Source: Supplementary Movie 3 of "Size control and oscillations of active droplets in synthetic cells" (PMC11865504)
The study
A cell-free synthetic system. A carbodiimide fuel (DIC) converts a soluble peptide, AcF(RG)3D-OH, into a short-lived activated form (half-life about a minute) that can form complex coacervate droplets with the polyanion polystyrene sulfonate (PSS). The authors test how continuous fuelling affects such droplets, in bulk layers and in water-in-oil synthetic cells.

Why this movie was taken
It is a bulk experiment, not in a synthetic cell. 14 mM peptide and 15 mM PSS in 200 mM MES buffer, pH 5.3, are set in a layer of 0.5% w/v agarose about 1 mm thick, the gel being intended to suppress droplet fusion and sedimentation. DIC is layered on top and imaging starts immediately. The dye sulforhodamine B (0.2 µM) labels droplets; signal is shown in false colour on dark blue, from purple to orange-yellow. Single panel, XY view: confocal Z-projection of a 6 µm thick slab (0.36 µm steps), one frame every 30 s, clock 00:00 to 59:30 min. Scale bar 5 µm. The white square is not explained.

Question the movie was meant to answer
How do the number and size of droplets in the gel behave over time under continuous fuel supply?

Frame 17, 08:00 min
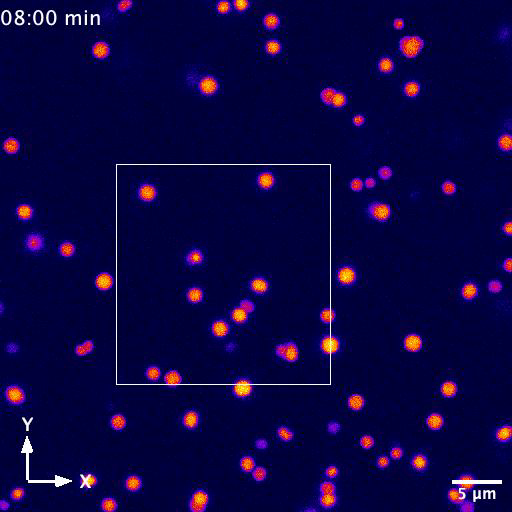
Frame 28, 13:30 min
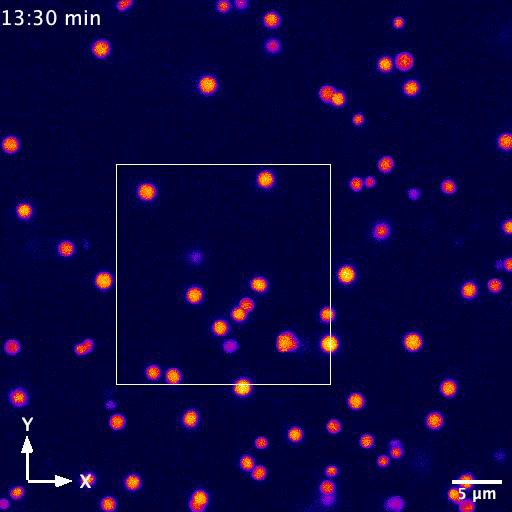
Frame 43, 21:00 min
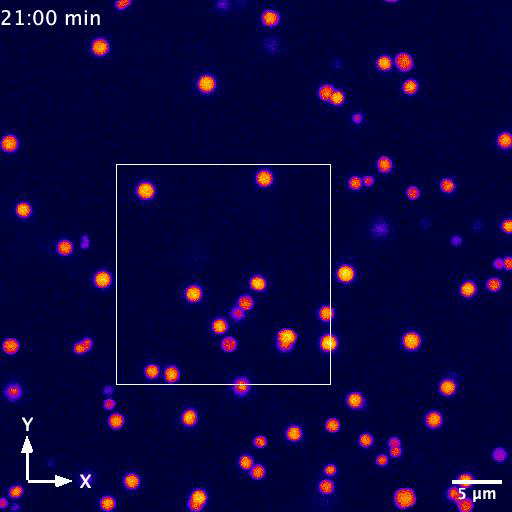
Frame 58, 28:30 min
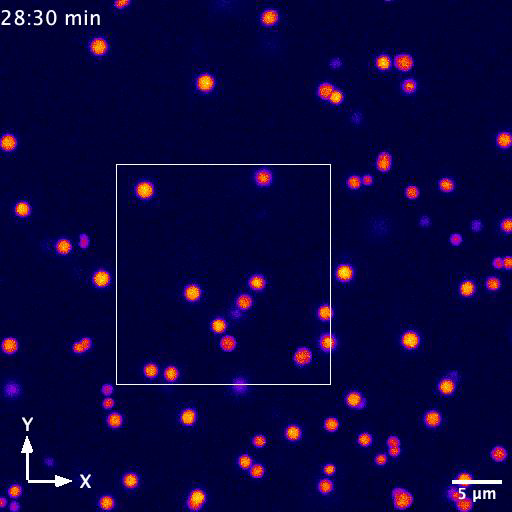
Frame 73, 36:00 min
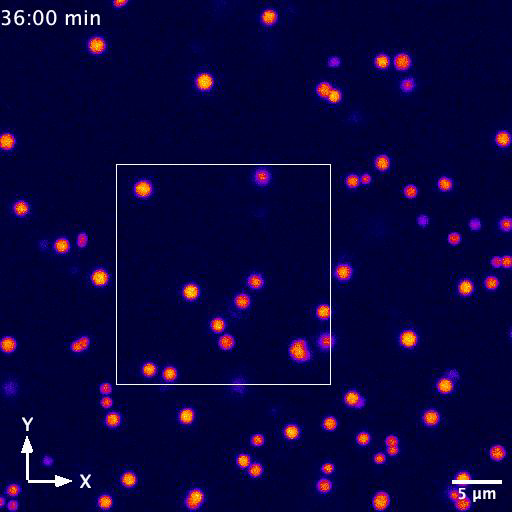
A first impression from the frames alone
A freely tumbling group of droplets stays together for tens of minutes without merging. Frames: from about 08:00 the body alternates between compact, two-lobed and roughly three-lobed outlines (20:00, 43:30, 59:30). It roams only a few micrometres and never settles into one larger sphere. Inference: members that rotate and rearrange this freely probably share one fluid-filled gel cavity, so solid agarose walls between them are hard to invoke. This weakens the agarose-film explanation in my summary. A barrier at the droplet surface is possible (charge, an adsorbed agarose or PSS layer, or a skin maintained by turnover), combined with weak adhesion that holds the group together. Established: liquid droplets of low viscosity normally coalesce soon after true contact, and the gel-free companion movie shows merging.

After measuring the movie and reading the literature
Tumbling droplet cluster is one moving droplet, smeared
The shape-changing "cluster" is most likely a single droplet jiggling in a pocket of the gel while the microscope slowly scans through depth, so the flattened picture stacks several of its positions into one lobed outline.

The deciding test, the raw z-slices, is not available. What can be measured says that the lobed, roaming body is one droplet, not a group that refuses to merge.

Seen. The body is found in 105 of 107 frames and wanders within about 2.4 x 4 µm, with one to four lobes. Its footprint has no memory between frames (lag-1 correlation 0.09). It is below 1.2 droplet areas in 15 of 105 frames, of which 6 are bright and round, and above 2.12 in only 7. Frame 113 is a single disc; frame 102 showed three to four lobes.

Why lobes appear. Each frame is a maximum projection of a 6 µm stack in 0.36 µm steps, every 30 s. A free droplet this size diffuses micrometres during such a scan (established physics). Successive slices then catch it in different places.

Control. Three other mobile bodies in this movie come to rest, and 3 of 3 are single discs at rest. The clearest was single and fixed to frame 11, lobed while mobile at frames 12-26 (215-439 px), and single again at frame 27 (172 px); its identity across a 3 µm jump is inferred. The lower-right body is irregular when moving and one disc at frames 70-89; the upper-right body settles too. Movie 4 holds one more body that alternates between round and lobed. The body in question never rests, so this evidence reaches it by analogy.

Simulation. One droplet with D = 0.1 µm2/s in a 1 µm cavity reproduces the area spread and 7% of frames above 2.12. Moving bound pairs or triplets give 86-100% above 2.12 and none below 1.2; two unbound droplets give 46-73%, with separate objects in 13-38% of frames against none seen.

Against. The model under-predicts brightness variation (CV 0.05 against 0.13), also near the slab edge; the largest footprint (2.95) exceeds the best run (2.56-2.73); parameters and slice time were assumed.

Consequences. The surface-barrier and adhesion ideas lose their support here, as does the argument against gel walls. For the four mobile bodies counted, droplets move in 0.5% agarose; why is untested. The authors report sinking below 0.5%. Projected radii of mobile droplets are inflated (inference), but mobile detections are about 3% (126 against 3783).

The source does not discuss these bodies in what was read. Nearest opened work: PMC6502825. Nothing new remains beyond the artefact.

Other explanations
A. Bound group of three tumbling (first reader), about 1%. Simulated frozen: 2.28-3.19 (compact), 2.16-3.15 (linear); moving during the scan: medians 3.39-3.79, 100% of frames above 2.12, 0% below 1.2. Measured: median 1.54, 7 of 105 above 2.12, 15 of 105 below 1.2.
B. Bound pair, about 2%. Frozen: median 1.98, 2% below 1.2, max 2.12; moving: median 2.47-2.96, 86-88% above 2.12, 0% below 1.2. Smaller members would ease this, but no small member is seen alone.
C. Two unbound droplets in one pocket, about 4%. Four runs: median 2.03-2.54, 46-73% above 2.12, 13-38% with a separate second object; measured 0 of 105 with a second object. For it: one run gives 12% below 1.2, close to the measured 14%.
D. One droplet truly deforming, below 1%: lobes are overlapping droplet-sized discs.
E. Different passing droplets, below 1%: found in 105 of 107 frames in a confined range.

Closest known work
PMC6502825 (opened, passages) is the nearest opened apart from the source: 200 nm tracers and bacteria move and pause in a porous gel; a time-projection of one tracer gives an extended shape. Same: confined motion with pauses, one object looking extended when positions are overlaid. Different: jammed microgels, fast tracking, deliberate projection, no droplets. 
PMC11865504 (source, opened): same movie; no discussion of mobile droplets. 
PMC13622644 (abstract only): sequential z-stacks are slow and susceptible to movement. 
PMC11798348 (abstract only): real oligomeric coacervate clusters in another system; relevant only to rivals A and B. 
Left as new: nothing beyond noting this artefact in this movie. Six searches.

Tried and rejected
- Grain of mobile versus stationary cores: relative noise 0.09 versus 0.08 at matched brightness; expected direction, too small to use. 
- First body segmentation caught the white line (67 px rows); redone with it masked. 
- Phase-correlation drift returned zeros. 
- Blanket mobile detection in movie 4 is mostly small flickering objects (median 61 px); only the one visually checked body is used. 
- Slab-edge simulation as a cause of the brightness variation: did not work, CV stayed 0.05. 
- 370 px upper-right object at frames 100 and later: two neighbours joined by the threshold, not a mobile body. 
- Authors' circularity filter: below 0.8 in 12% of body frames and 0% for two other mobile bodies (my perimeter estimate), so it would not remove most of them.

